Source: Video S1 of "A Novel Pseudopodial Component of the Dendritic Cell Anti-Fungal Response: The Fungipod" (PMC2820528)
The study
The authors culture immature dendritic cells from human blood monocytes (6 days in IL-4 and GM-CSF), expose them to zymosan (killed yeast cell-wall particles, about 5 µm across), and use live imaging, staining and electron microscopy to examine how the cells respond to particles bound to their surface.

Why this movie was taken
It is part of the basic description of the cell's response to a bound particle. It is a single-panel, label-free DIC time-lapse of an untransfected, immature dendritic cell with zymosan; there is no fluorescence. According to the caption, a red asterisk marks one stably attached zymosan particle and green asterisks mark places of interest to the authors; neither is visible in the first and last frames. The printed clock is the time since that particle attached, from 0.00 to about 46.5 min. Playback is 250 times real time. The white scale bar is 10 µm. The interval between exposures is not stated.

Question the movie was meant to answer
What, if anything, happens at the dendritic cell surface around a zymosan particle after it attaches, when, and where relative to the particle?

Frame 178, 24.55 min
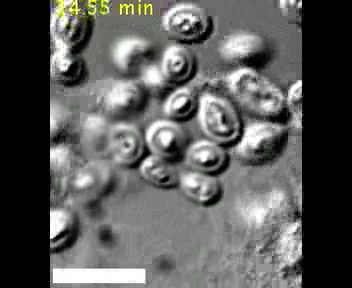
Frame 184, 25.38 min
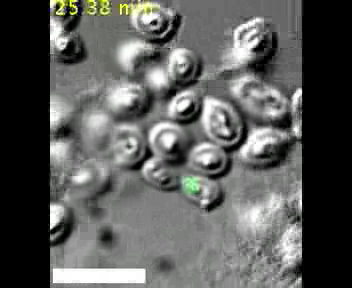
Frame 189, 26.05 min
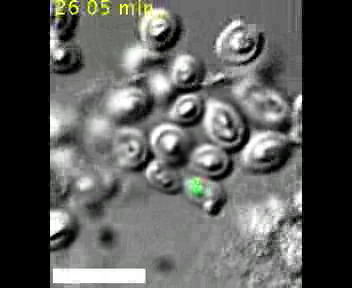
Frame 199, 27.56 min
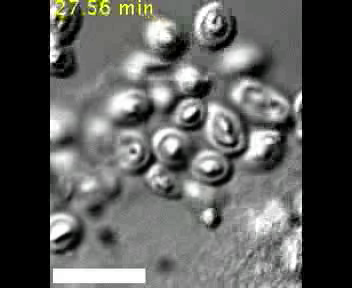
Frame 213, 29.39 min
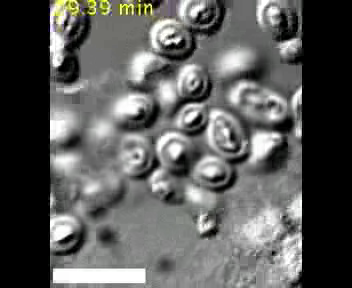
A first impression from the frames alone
A late, one-sided membrane structure cycles beside a bound particle for about 20 minutes without visible closure. Seen: no protrusion is evident at the marked particle for nearly 24 min. A pale spot then becomes a knob by about 26 min, and one place is reshaped through spikes, loops and rims until about 46 min. Margin ruffles elsewhere usually last a minute or two. Established: a conventional phagocytic cup usually closes within minutes of engagement and follows the particle surface. Inference: this is a long-lived dorsal protrusion nucleated at a mature contact, not a slow cup. DIC shows neither actin nor closure, and tilting of the particle could contribute to the early shapes.

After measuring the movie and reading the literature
Late membrane stalk on a yeast particle: known
About 24 minutes after a yeast particle sticks to this dendritic cell, a lasting and constantly reshaping structure appears at the particle's inward edge, which is the "fungipod" that the source paper names and illustrates with this very movie.

This movie cannot test the cause: it has no actin, membrane or height signal and no control particle. Within that limit, the first reader's observation largely holds, for 2 of 7 tracked particles on one cell.

The marked particle keeps its appearance until about 24 min after attachment. A pale spot then shows at its inward edge (frames 174-178), becomes a knob by 25.5-26.6 min, and passes through spikes, a loop and rims until the last frame. Its similarity to its own earlier image falls below 0.85 at 25.2 min. The sister particle does the same near 30 min, which the first reader left out. Of the other five, four show no clear structure and one is uncertain late. A thin margin fold beside the sister lasts only about 2.5 min.

Several measurements go against parts of the claim. 'Cycles' is not supported: the contrast shows no period beyond an autoregressive null (p=0.22). The similarity score is not specific, because two particles without a clear structure also cross its threshold. The authors' asterisks overlie both particles near the measured onsets, and the abrupt blur at frame 193 falls on what looks like a codec keyframe. Particle tilt probably adds to the early shapes. None of these produces a structure that loops and persists for 20 min.

The best explanation is a nascent fungipod, started late at a stable contact. Time, place and persistence are seen; actin, receptor and dorsal origin are inferred from the paper's other experiments. Videos S2, S5 and S6, chosen by the authors, all show long-lived particle-linked protrusions, and S2 shows a ragged one maturing. None records attachment followed by onset, so the delay was not retested. One-sided coiling uptake remains possible alongside it (Figure 6).

The source paper reports all of this. The text cites this movie for protrusions forming only after prolonged association, typically 0.5-2 h. Figure 1H prints this event with arrows. Figures 2D and S3 plot formation times. The reader's proposed bead control was done, with no fungipods on non-specific beads. The nearest other paper opened, on neutrophils, describes an outward push on zymosan followed by engulfment within minutes, a quicker and different response.

What is left is a hint from two particles, confounded with binding time, that the innermost ones respond first. The interpretation is right, but it is the paper's main finding.

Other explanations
1. One-sided (coiling) engulfment: about 5%. For: the paper shows actin/cortactin wedges at particles, with or without fungipods, and monolateral engulfment in thin sections (Figure 6D, E, G). Against: on A the structure extends away from the particle. DIC cannot exclude it, and both could coexist.
2. Particle tilt, bud or local defocus as the whole explanation: about 1%. For: A becomes a blurred pale blob by frame 193 and B blurs by about 241. Against: the structure appears before the blur on A, then loops and forms rims for 20 min. As a contributor to the early shapes: likely.
3. Codec or asterisk artefact: under 1% for the structure; it does affect the onset frames and frame 193.
4. Ordinary margin fold: under 1%; the one followed here lasts about 2.5 min against over 20 min (n=1).

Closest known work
PMC2820528 (source; opened): the same event, same movie and same interpretation. Left as extra: only this clip's particle-by-particle times, the failed periodicity test, and the overlay and codec caveats; no new biology.
PMC3029235 (opened): human neutrophils push zymosan outward (1.03 +/- 0.3 um) before engulfing it in 167 +/- 73 s. Same: a protrusive, outward first response to zymosan. Different: seconds to minutes rather than tens of minutes, immediate, and ends in uptake; no long-lived stalk.

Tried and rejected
Periodicity: no excess over AR(1), p=0.22. Similarity drop as an automatic detector: rejected, since D and G cross threshold without a clear structure and C, which may have one, does not. Global focus drift: rejected by E and F. Abrupt blur at frame 193 as a sudden biological event: rejected, coincides with a keyframe and overlay removal.

